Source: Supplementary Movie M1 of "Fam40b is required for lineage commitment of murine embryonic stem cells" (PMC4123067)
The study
The authors silence Fam40b with a stably expressed shRNA in mouse CGR8 embryonic stem cells, let the cells differentiate as embryoid bodies (EBs) from hanging drops, and compare them with control EBs by gene expression and by scoring EBs for beating areas (cardiomyocyte foci).

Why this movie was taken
It is the control recording of a pair; the other movie shows a Fam40b knockdown EB. It films a 12-day EB, in this paper normally made from cells carrying the empty pGFP-V-RS vector without shRNA (the file itself has no label saying so). EBs were watched on an inverted phase contrast microscope and filmed with a digital camera. It is a single greyscale transmitted-light view, with no fluorescent marker shown. Frame interval, total duration and scale are not stated.

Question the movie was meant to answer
Does this control EB show any contractile activity at day 12, and if so, where and with what rhythm?

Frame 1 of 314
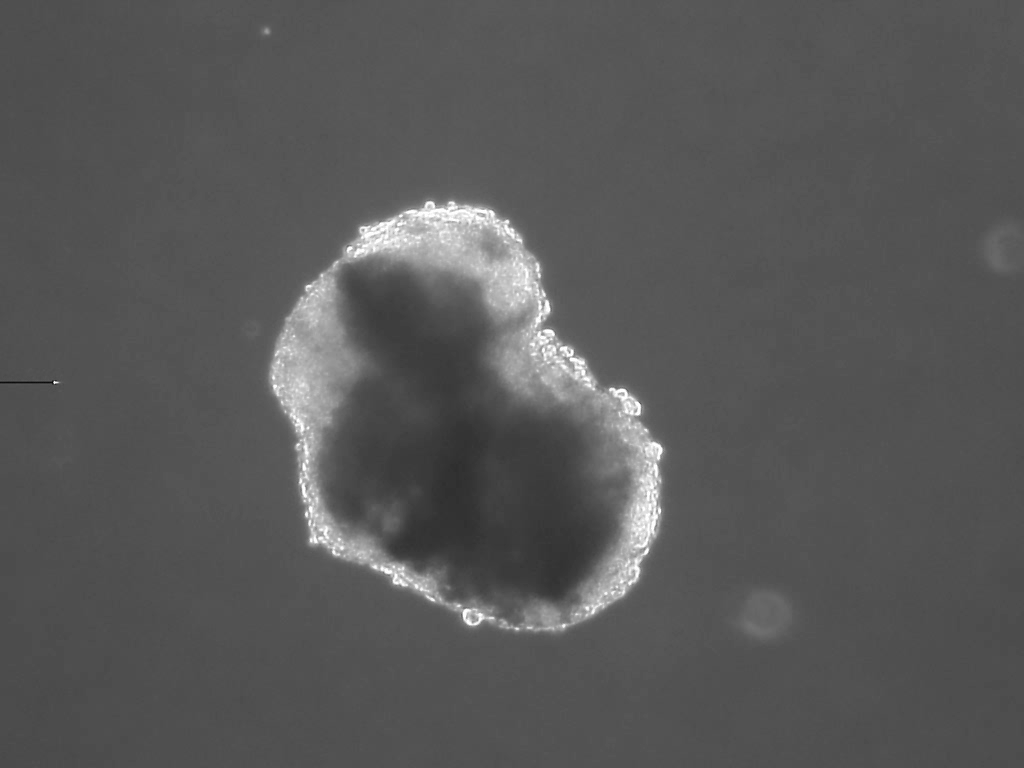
By day 12 this embryoid body is a compact multicellular tissue, grown from mouse stem cells that aggregated in a hanging drop and left pluripotency together. In other EB work, the outer cells often form an endoderm-like epithelium while inner cells produce derivatives of all three germ layers, including mesoderm that yields cardiomyocytes. Those cardiomyocytes can beat without nerves: pacemaker-like cells depolarize spontaneously, calcium rises and sarcomeres shorten, and gap junctions spread the excitation so that a focus contracts as a unit and pulls on its passive neighbours.

This body, presumably carrying the empty vector, should retain normal Fam40b expression, so it tests whether the differentiation programme reaches working cardiac muscle when the gene is not silenced.

The tissue has two unequal lobes joined at a waist, perhaps from uneven growth or fusion of aggregates. A thick, opaque core runs through both, while thinner, translucent tissue forms the rim and widens in the smaller lobe, where it could be cystic. The border is largely continuous, with rounded cells clinging at the waist that may be loosely attached or dying. Opacity here reflects mainly thickness, so it cannot identify cardiomyocytes, and a single frame cannot tell whether any focus is contracting or resting.

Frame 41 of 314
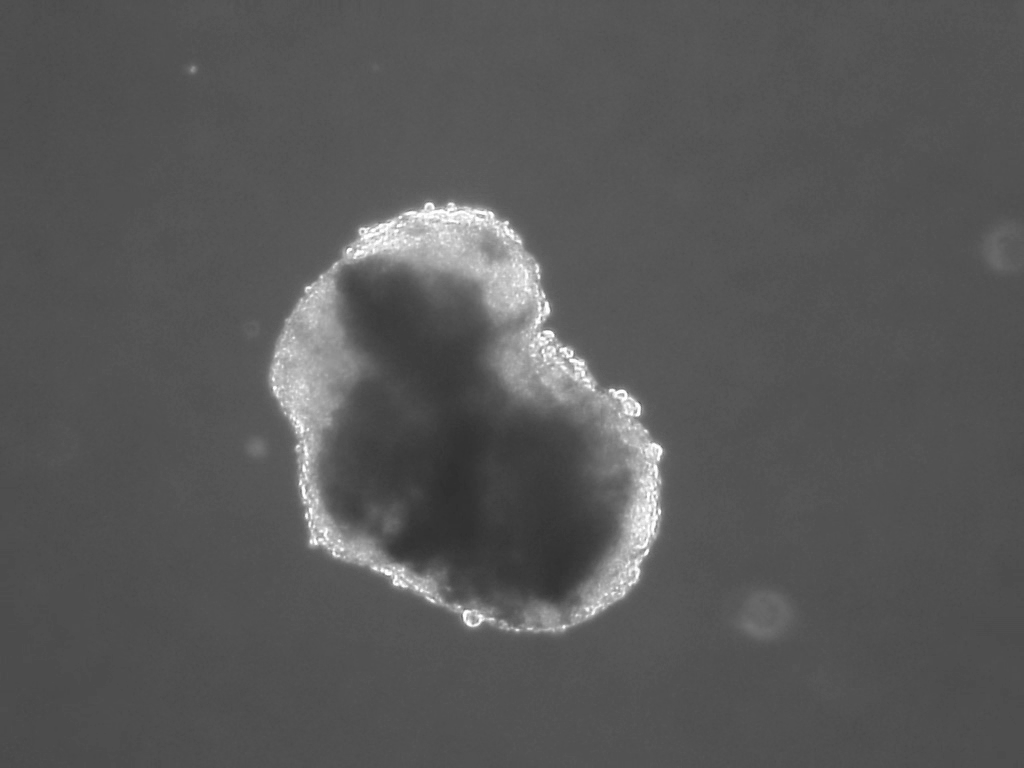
The embryoid body already beats in this stretch: it twitches twice, so it very probably contains a working, spontaneously firing cardiomyocyte focus. The first pull starts near frame 9 and the second near frame 26. Each time the larger lobe, the rounded cells at the waist and the cell on the far margin swing together toward the flank opposite the waist cells, peak within about two frames, return most of the way in the next three to four, and then lie still until the next event. The swing is small, about 1% of the larger lobe's width, so it is easily missed unless frames close together are compared.

A fast pull with a slower return fits a calcium rise and sarcomere shortening, followed by calcium clearance and recoil of stretched passive tissue. Specks in the medium drift steadily one way, so the recoil runs against the flow, and an out-of-focus object nearby stays put, which argues against a jolt of the stage.

One gap of about 17 frames gives no rhythm yet. The smaller lobe's outer end moves only about a quarter to a third as far as the larger lobe, so the body mainly pivots, which does not say where the focus lies.

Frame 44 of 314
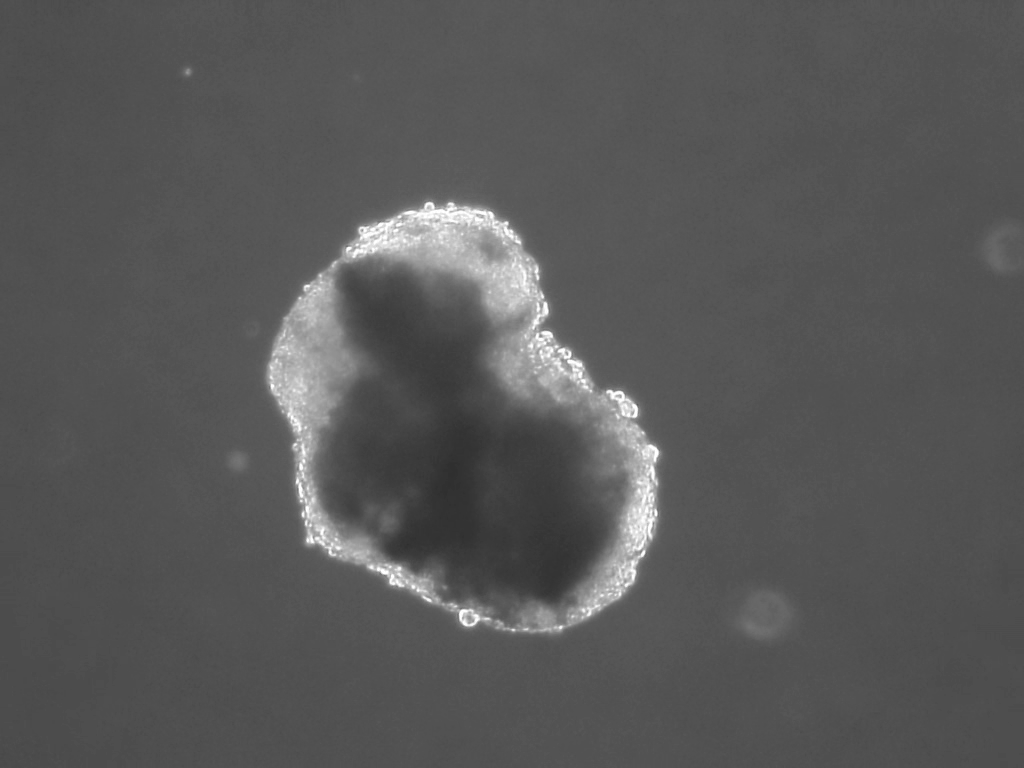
The embryoid body starts a third twitch, so its contractions are recurring. After resting at first, the larger lobe, its rim cells and the rounded cell on its far margin step together in the usual direction from frame 43 and reach full displacement by frame 44. The far end of the smaller lobe moves only about a quarter as far. So sudden a step after a rest fits a calcium rise and sarcomere shortening in a cardiomyocyte focus.

Because opposite sides of the larger lobe move together, the tissue pivots rather than visibly narrowing, as if a buried focus turned a loosely held body. Nearby specks drift in the same general direction, but they were moving just as steadily while the body rested, so they do not explain the step. The recoil of this twitch has not yet appeared.

The onset comes about 17 frames after the second twitch, the same as the first gap. Two equal gaps suggest spontaneous pacemaker firing, though they are too few to establish a rhythm.

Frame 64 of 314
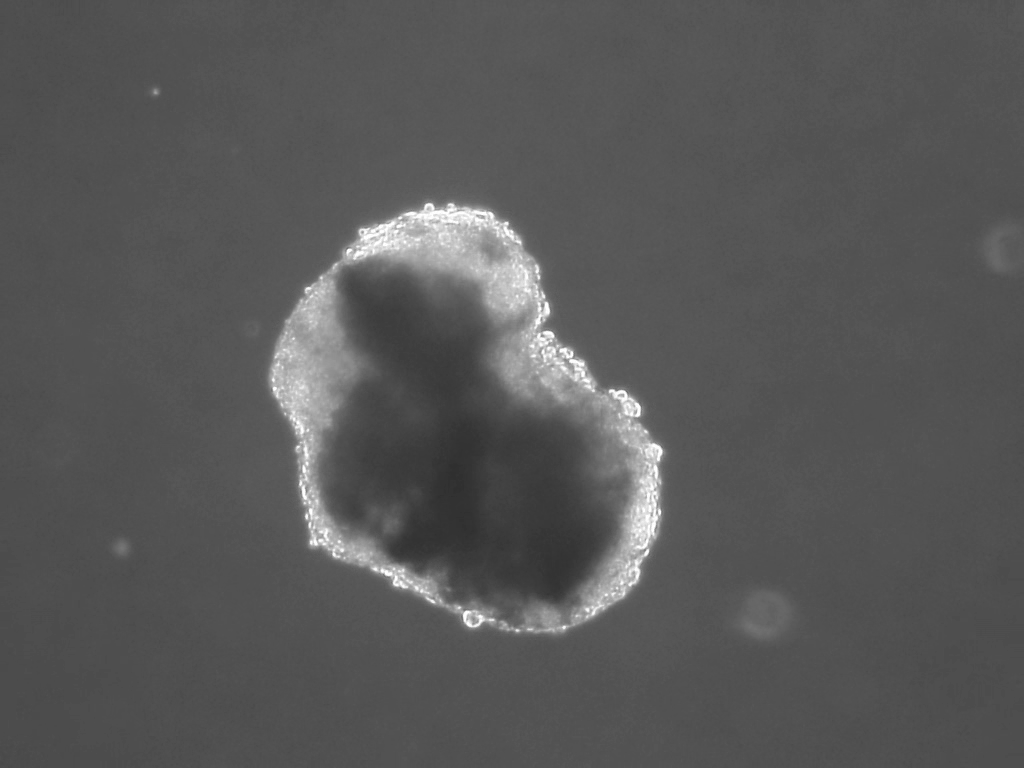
The embryoid body relaxes from its third twitch and then rests, so that step also counts as a contraction with recoil. The larger lobe, the rounded cells at the waist and the cell on the far margin swing most of the way back within about three frames, settle over the next several, and then hold their places. Specks in the medium keep travelling the opposite way throughout, so the flow does not explain the return, and out-of-focus objects nearby stay put, which argues against a jolt of the stage.

Probably calcium was cleared, the sarcomeres released and the stretched passive tissue sprang back. The long quiet afterwards would be diastole, while pacemaker cells depolarize toward threshold.

No fourth twitch is visible about 21 frames after the third began, so this pause is already longer than the two earlier gaps of about 17. The firing is therefore not strictly even. The far end of the smaller lobe again moves least, so the body pivots near it, but that need not be where the focus lies.

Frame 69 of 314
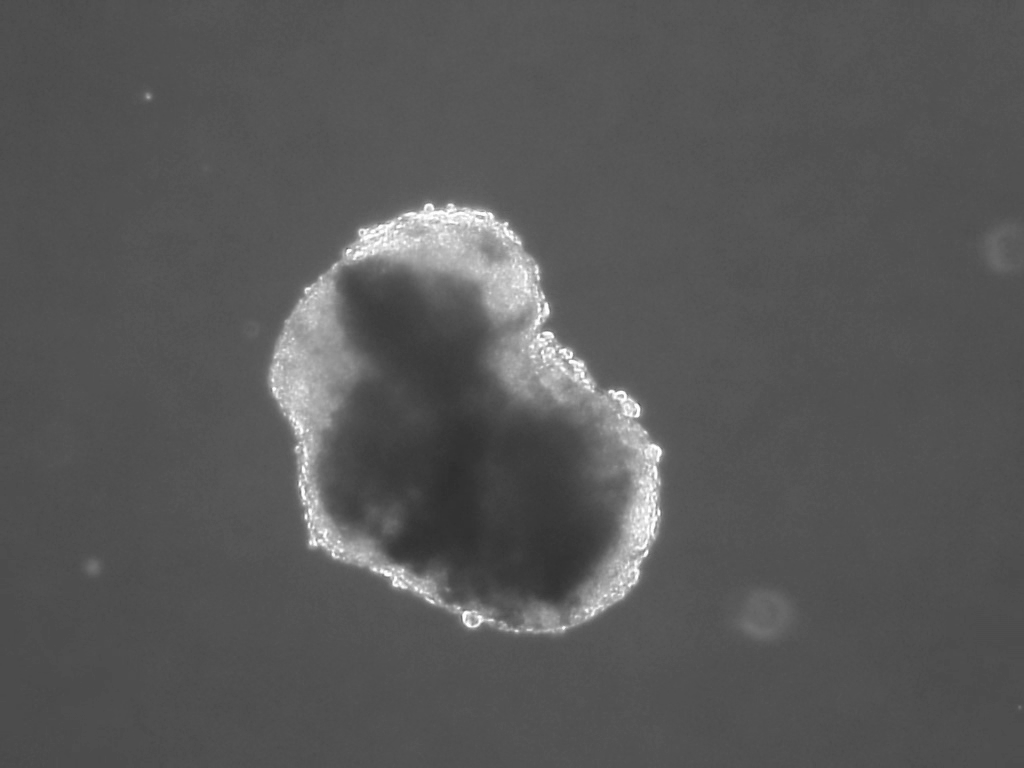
The embryoid body fires a fourth twitch, so cardiomyocyte beating remains the best explanation for the movement. The larger lobe and its attached rim cells begin to shift right after the resting frame, reach full displacement within about two frames, stay there for about one more, then ease most of the way back. This quick pull and slower return fits calcium-triggered sarcomere shortening, followed by calcium clearance and elastic recoil of the passive tissue. Specks in the medium keep drifting steadily one way throughout, so flow cannot explain the reversal.

This twitch starts about 22 frames after the third, against about 17 for the two earlier gaps, which suggests spontaneous but uneven pacemaker firing. No rate per minute can be given.

The larger lobe's two flanks move equally, its far margin slightly more, and the smaller lobe's far end least. Movement that simply grows with distance from the smaller lobe's tip is what a turning body would show, so it does not place the focus.

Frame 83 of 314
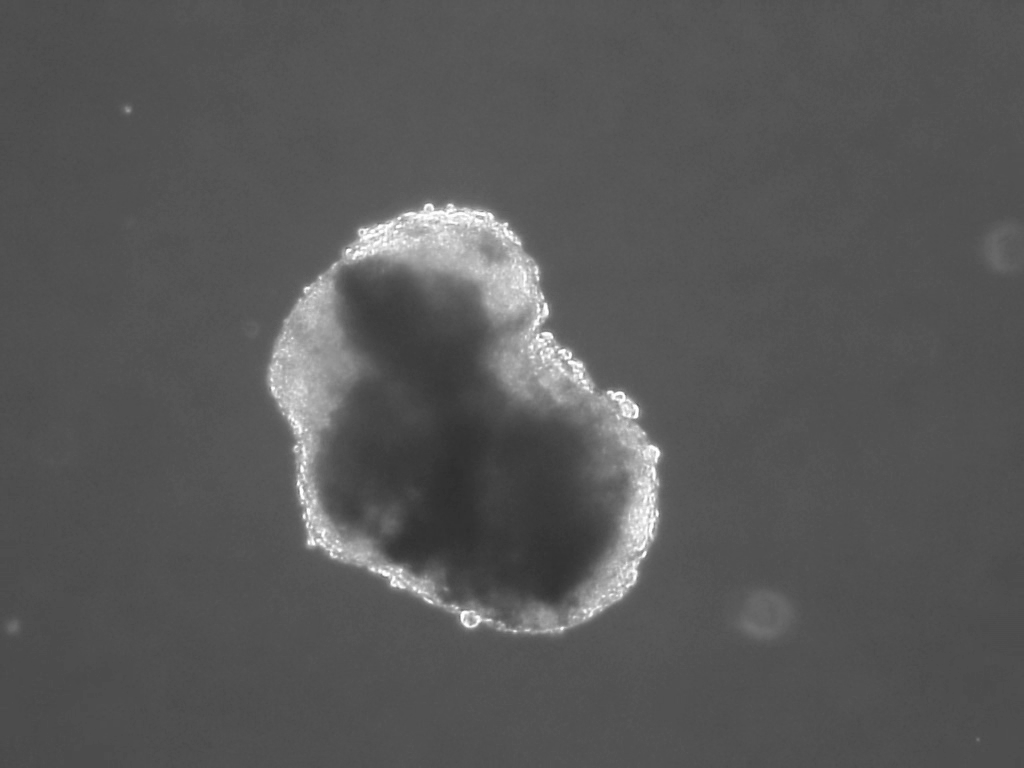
The embryoid body starts a fifth twitch, which strengthens the case for a spontaneously firing cardiomyocyte focus. The tissue finishes its recoil and rests through most of the interval, as expected in diastole, when calcium is low and sarcomeres are relaxed. Only in the last frame do the larger lobe, the waist cells and the rounded cell on the far margin shift together in the same direction as before, already through about two thirds of the usual swing, while the smaller lobe's outer end moves much less. Medium specks drift steadily throughout, so they do not explain this abrupt step, but the tissue has not yet sprung back, so the contraction is incomplete as evidence.

This onset comes about 18 frames after the fourth, so the gaps run roughly 17, 17, 22 and 18. Pacemaker firing is therefore recurrent but modestly uneven. The coupled rocking again leaves the focus unlocated.

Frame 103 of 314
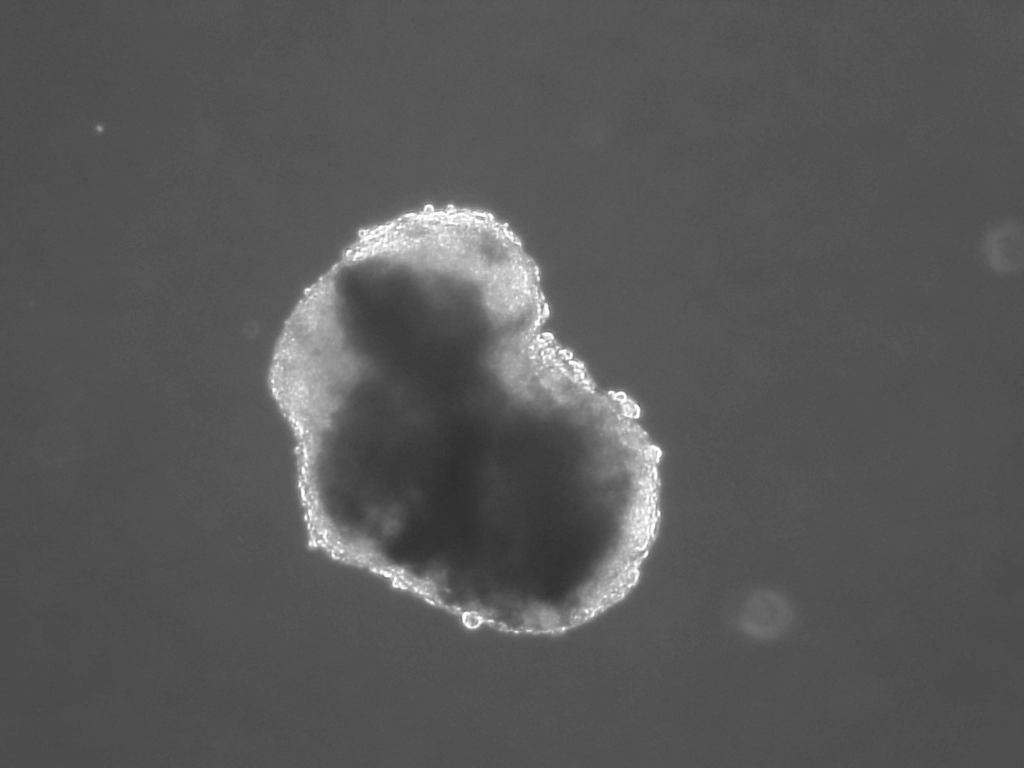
The embryoid body completes its fifth twitch and relaxes, so the step seen at the end of the last interval now counts as a contraction with recoil. After reaching its peak one frame later, the larger lobe, the waist cells and the rounded cell on its far margin move most of the way back together within about three frames, then settle and stay nearly still. The outer end of the smaller lobe again moves least. A medium speck drifts steadily throughout, partly against the direction of recoil, so flow is a poor explanation.

Probably the cardiomyocytes cleared their calcium, the sarcomeres released and the stretched passive tissue sprang back. The focus would then be in diastole while its pacemaker cells slowly depolarize toward threshold.

The last frame catches the very start of a sixth twitch: the larger lobe has moved about a fifth of its usual swing. That is about 20 frames after the fifth began, within the earlier gaps of roughly 17 to 22. The whole-lobe pivot still does not locate the focus.

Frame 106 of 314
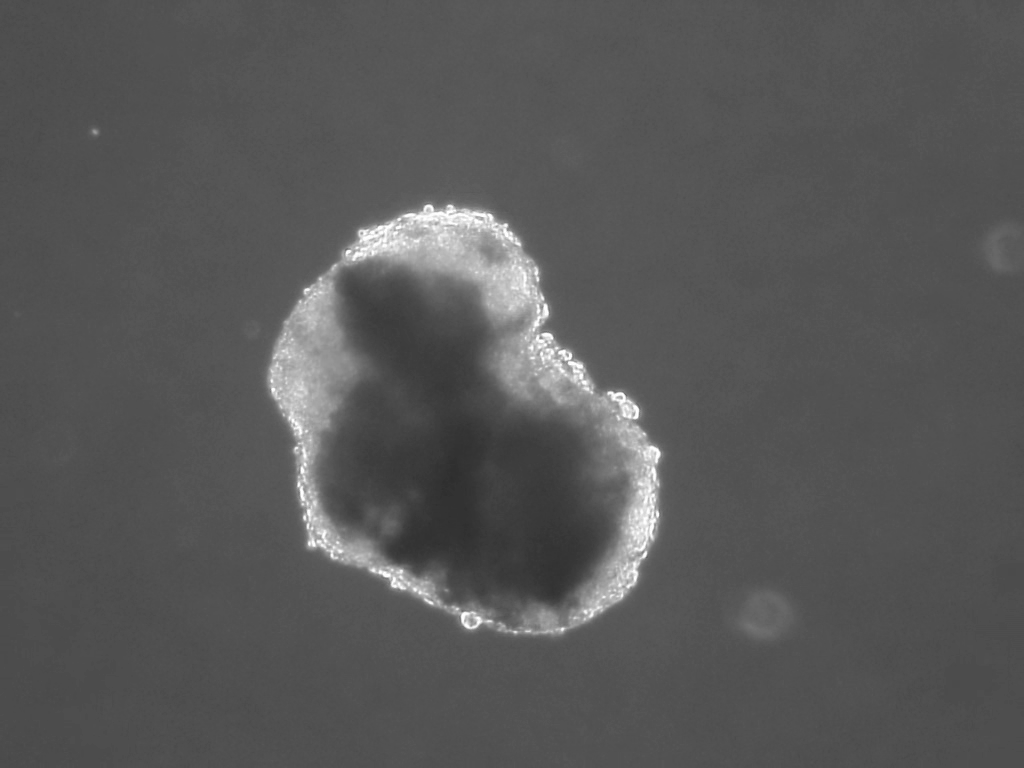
The embryoid body fires its sixth twitch in full, so a spontaneously active cardiomyocyte focus remains the best explanation. From a small initial shift, the larger lobe, its waist cells and the rounded cell on its far margin step to nearly full displacement within about one frame, in the same direction as before. They hold for roughly one more frame, then come almost halfway back, while the smaller lobe's outer end moves much less. The medium speck drifts on the same way as the tissue starts to recover, so flow does not explain the reversal. Sarcomere shortening is probably giving way to calcium clearance and elastic recoil, but relaxation is incomplete.

This twitch began about 20 frames after the fifth, so the gaps run roughly 17, 17, 22, 18 and 20. The pacemaker therefore looks recurrent and only moderately uneven, with the same pivot each time suggesting one dominant focus rather than several competing ones. The coupled motion still cannot place that focus, and the unknown frame interval prevents a rate.

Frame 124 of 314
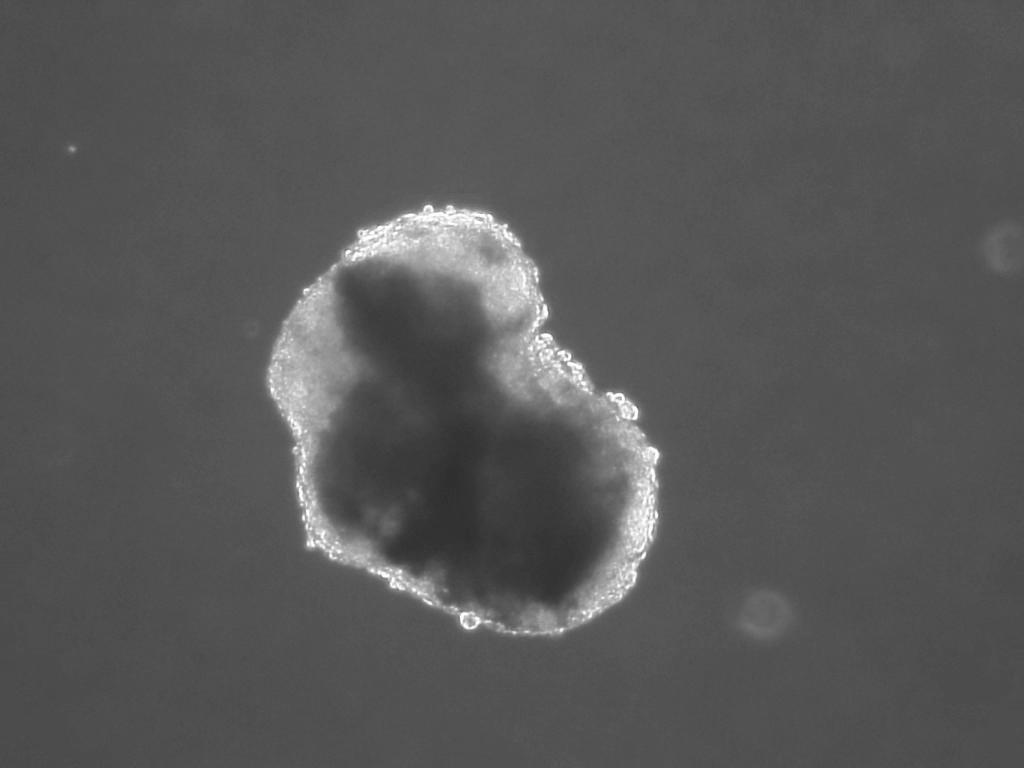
The embryoid body finishes its sixth twitch, rests, and then fires a seventh, which fits a cardiomyocyte focus driven by its own recurring pacemaker discharge. The larger lobe, the waist cells and the cell on its far margin recover most of their displacement within about two to three frames, and the tissue then stays nearly still for about a dozen more. Calcium has probably been cleared by then, leaving the sarcomeres relaxed while pacemaker cells drift back toward threshold.

In the last two frames the same structures step together in the direction of the earlier twitches, while the smaller lobe's outer end moves much less. A drifting speck keeps a steady course through recoil, rest and this new step, so flow does not explain the sequence. The recoil of the seventh twitch has yet to appear.

This onset falls about 20 frames after the sixth, so the gaps now run about 17, 17, 22, 18, 20 and 20, a fairly steady rhythm with modest variation. The focus remains hidden by the shared pivot and opaque core.

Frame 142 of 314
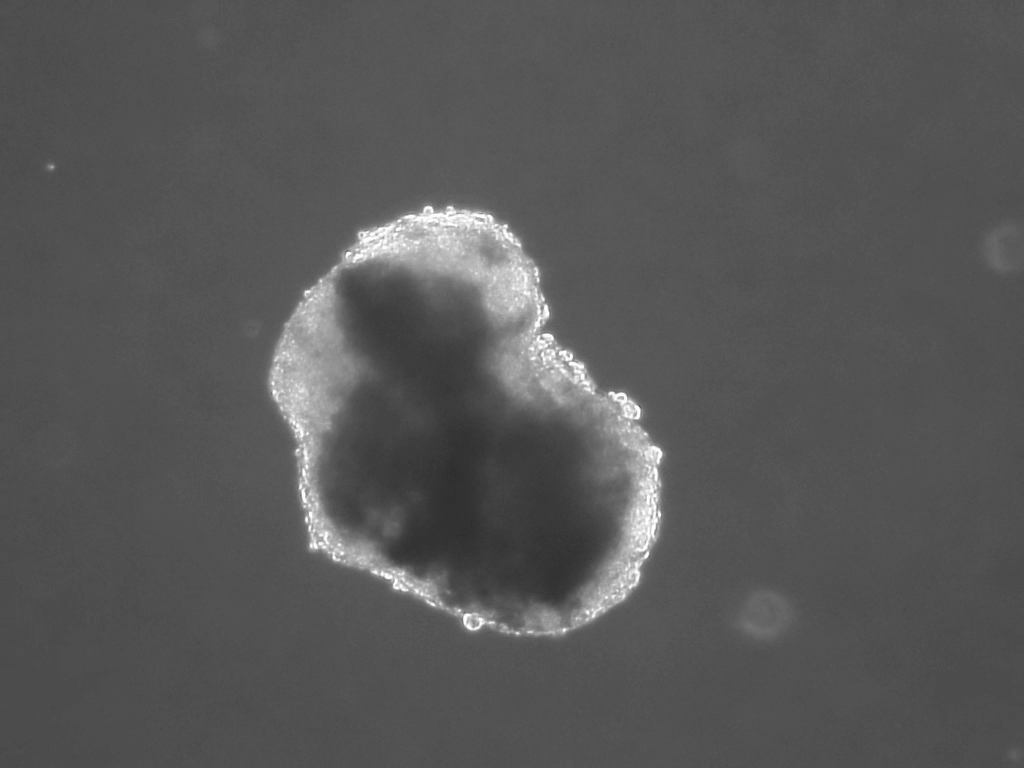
The embryoid body completes its seventh twitch by relaxing, then rests until the end of the interval, so the step seen last time now counts as a full contraction. The larger lobe, the waist cells and the cell on its far margin reach their peak one frame in and then recoil together. Most of the return is done within about three frames and the remainder over the next several, after which they hold still. This front-loaded recovery probably reflects calcium being cleared and cross-bridges releasing, with stretched passive tissue and fluid drag shaping the slower tail. The drifting speck moves largely against the recoil, so flow again does not carry the tissue.

No eighth twitch is visible about 19 frames after the seventh began, still within the earlier gaps of 17 to 22. The sideways swing reverses almost fully each time, as elastic recoil should. However, every beat leaves the body a little further along its long axis, larger lobe leading, by about a sixth of the swing, and the body hardly moves between beats. The contractions therefore seem to nudge a loosely held body along. The shared pivot still hides the focus.

